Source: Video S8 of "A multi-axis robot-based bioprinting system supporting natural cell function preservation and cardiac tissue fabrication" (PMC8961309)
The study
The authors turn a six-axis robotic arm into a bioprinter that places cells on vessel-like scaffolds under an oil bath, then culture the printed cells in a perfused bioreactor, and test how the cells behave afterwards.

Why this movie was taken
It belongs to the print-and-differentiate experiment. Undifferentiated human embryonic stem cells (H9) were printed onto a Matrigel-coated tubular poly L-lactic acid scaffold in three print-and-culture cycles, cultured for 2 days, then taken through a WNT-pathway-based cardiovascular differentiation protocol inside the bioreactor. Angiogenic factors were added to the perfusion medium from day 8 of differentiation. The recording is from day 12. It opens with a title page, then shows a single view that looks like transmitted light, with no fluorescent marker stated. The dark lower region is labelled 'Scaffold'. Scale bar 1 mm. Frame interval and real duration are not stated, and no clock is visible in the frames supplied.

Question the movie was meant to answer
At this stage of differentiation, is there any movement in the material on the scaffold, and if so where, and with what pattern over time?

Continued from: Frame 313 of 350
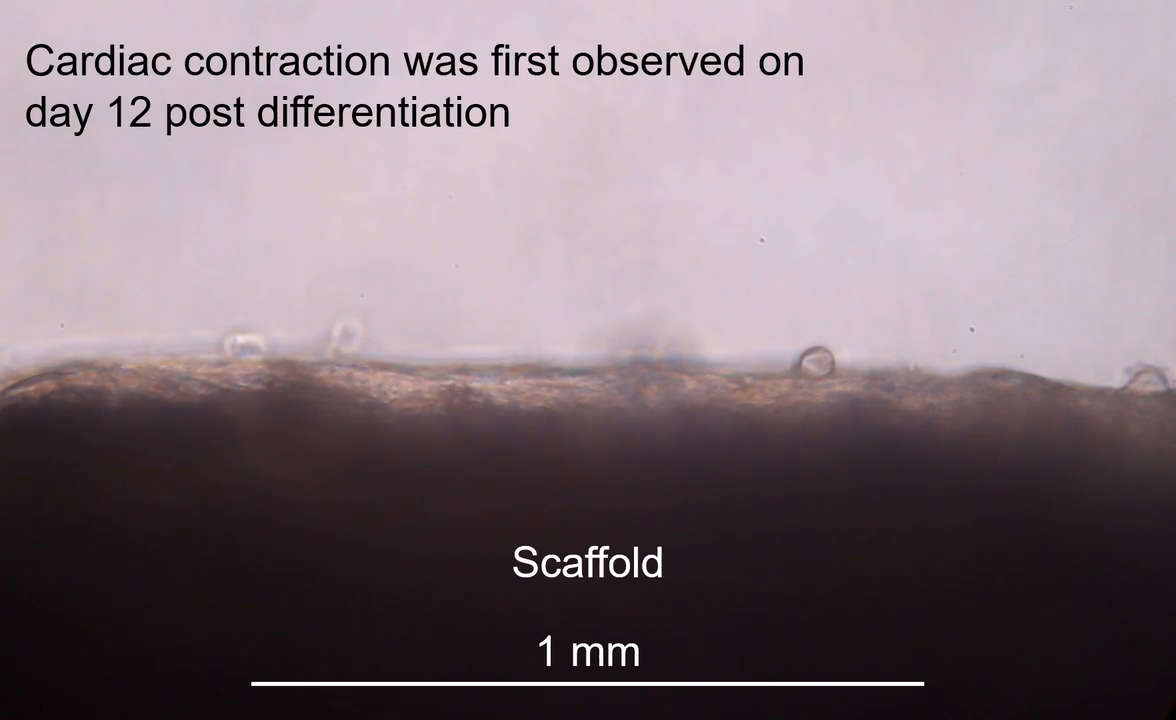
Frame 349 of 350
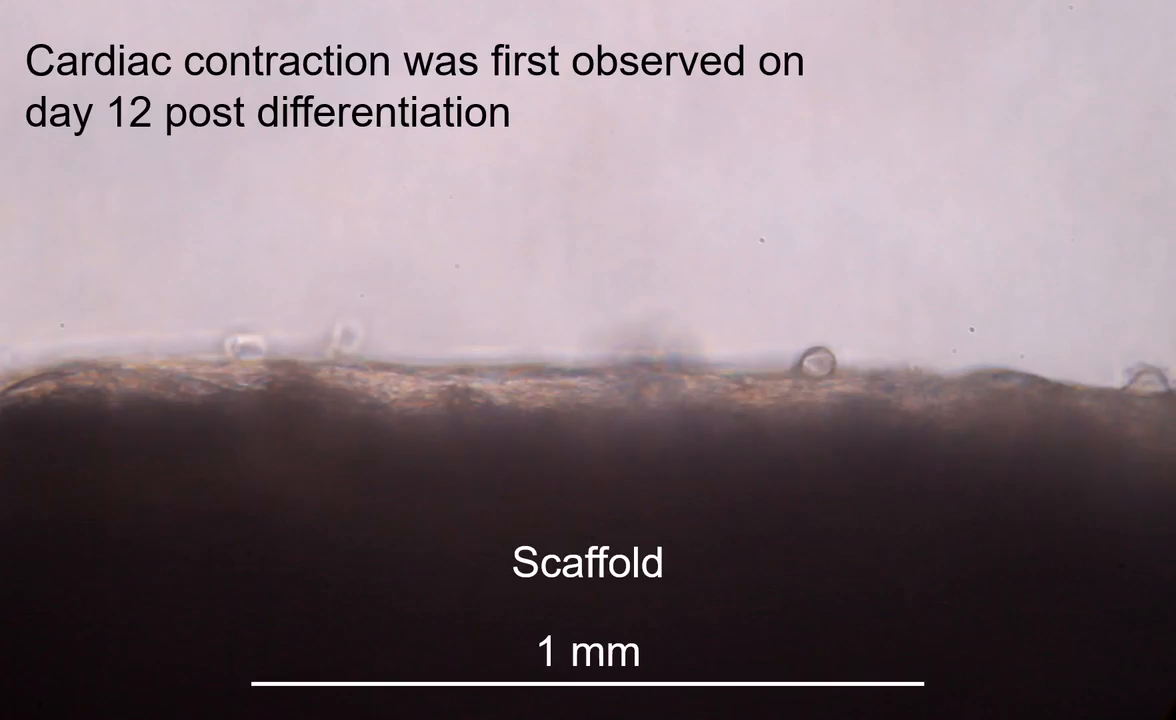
The cell layer ends the recording at rest, with no further twitch. From about frame 312 to 322 the edge moves partly back toward its earlier position, by about 0.5 to 0.8 µm, and then holds. The surface bodies go with it and keep their spacing, so this is probably the construct settling after the outward shift and not a contraction.

Across the whole view the layer contracted three times, with peaks near frames 69, 182 and 264, each a rapid pull toward the scaffold with shortening along the edge, followed by slower recovery. The rest after the last beat has already lasted about 85 frames, within the range of the earlier gaps, so its length does not show that beating has stopped. Contractile cells are therefore probably present, sparse or strongly restrained, since the movement is under 2 µm. Calcium imaging, or block of the beat by a calcium-channel inhibitor, would test whether excitation drives it; sarcomere and troponin T staining would show that cardiomyocytes do.

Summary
H9 stem cells printed on a Matrigel-coated polymer tube were driven by WNT signalling towards cardiovascular fates. In other cultures, the resulting cardiomyocytes fire spontaneously from about the end of the first week (PMC7595118): calcium release shortens their sarcomeres, and gap junctions spread the excitation.

No clock is shown, so times are frame numbers. The title page lasts to frame 48. From 49 a continuous, fibrous-looking band, about 60 µm deep and presumably cells and matrix, lines the opaque scaffold and carries rounded bodies about 50 µm across. The layer twitches three times, at 67–75, 181–191 and 262–270. In each, its edge is pulled toward the scaffold within two or three frames by up to about 1.5 µm, bodies more than 1 mm apart draw together by nearly 2 µm, and all recover more slowly. Between twitches it rests. At 278–284 the whole edge shifts outward by 1 to 2 µm without shortening, and part of this reverses by about 322; this is probably movement of the construct.

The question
Yes, the material on the scaffold moves, slightly and repeatedly. Peaks fall near frames 69, 182 and 264, so the gaps are 113 and about 82 frames; no fourth twitch occurs by 350. Three events cannot establish a regular rhythm, and without the real frame interval there is no rate. The movement involves the whole visible edge at nearly the same moment. It is strongest between the paired bodies and the blurred mound and about half as large or less toward the far end. Convergence of the bodies, rapid pull, slower release and full recovery favour contraction over drift or a jolt. That supports the authors' reading of cardiac contraction, but cell identity is not shown here, and a pulse of flow straining the layer is not strictly excluded.

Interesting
First, the mound above the middle of the edge hardly follows the twitches (about 0.4 µm or less), although its neighbours move two or more times as far. It could be a passive cell cluster, scaffold roughness or material at another depth. Confidence is low because it is out of focus; a focus series with nuclear and cardiac troponin T staining would decide.

Second, the gaps between beats are uneven. Immature pacemaking, or a focus that only sometimes captures the layer, could explain this, but two gaps are very few. A longer recording with calcium imaging would separate missed beats of the focus from failed conduction.

Third, the band looks fibrous along the edge, and the twitch shortens it in that direction as well as pulling it inward. Aligned cells could do this, or cells around the tube could tighten the layer against the curved scaffold. Confidence is low; map the strain from above and stain α-actinin, collagen and the endothelial marker CD31.

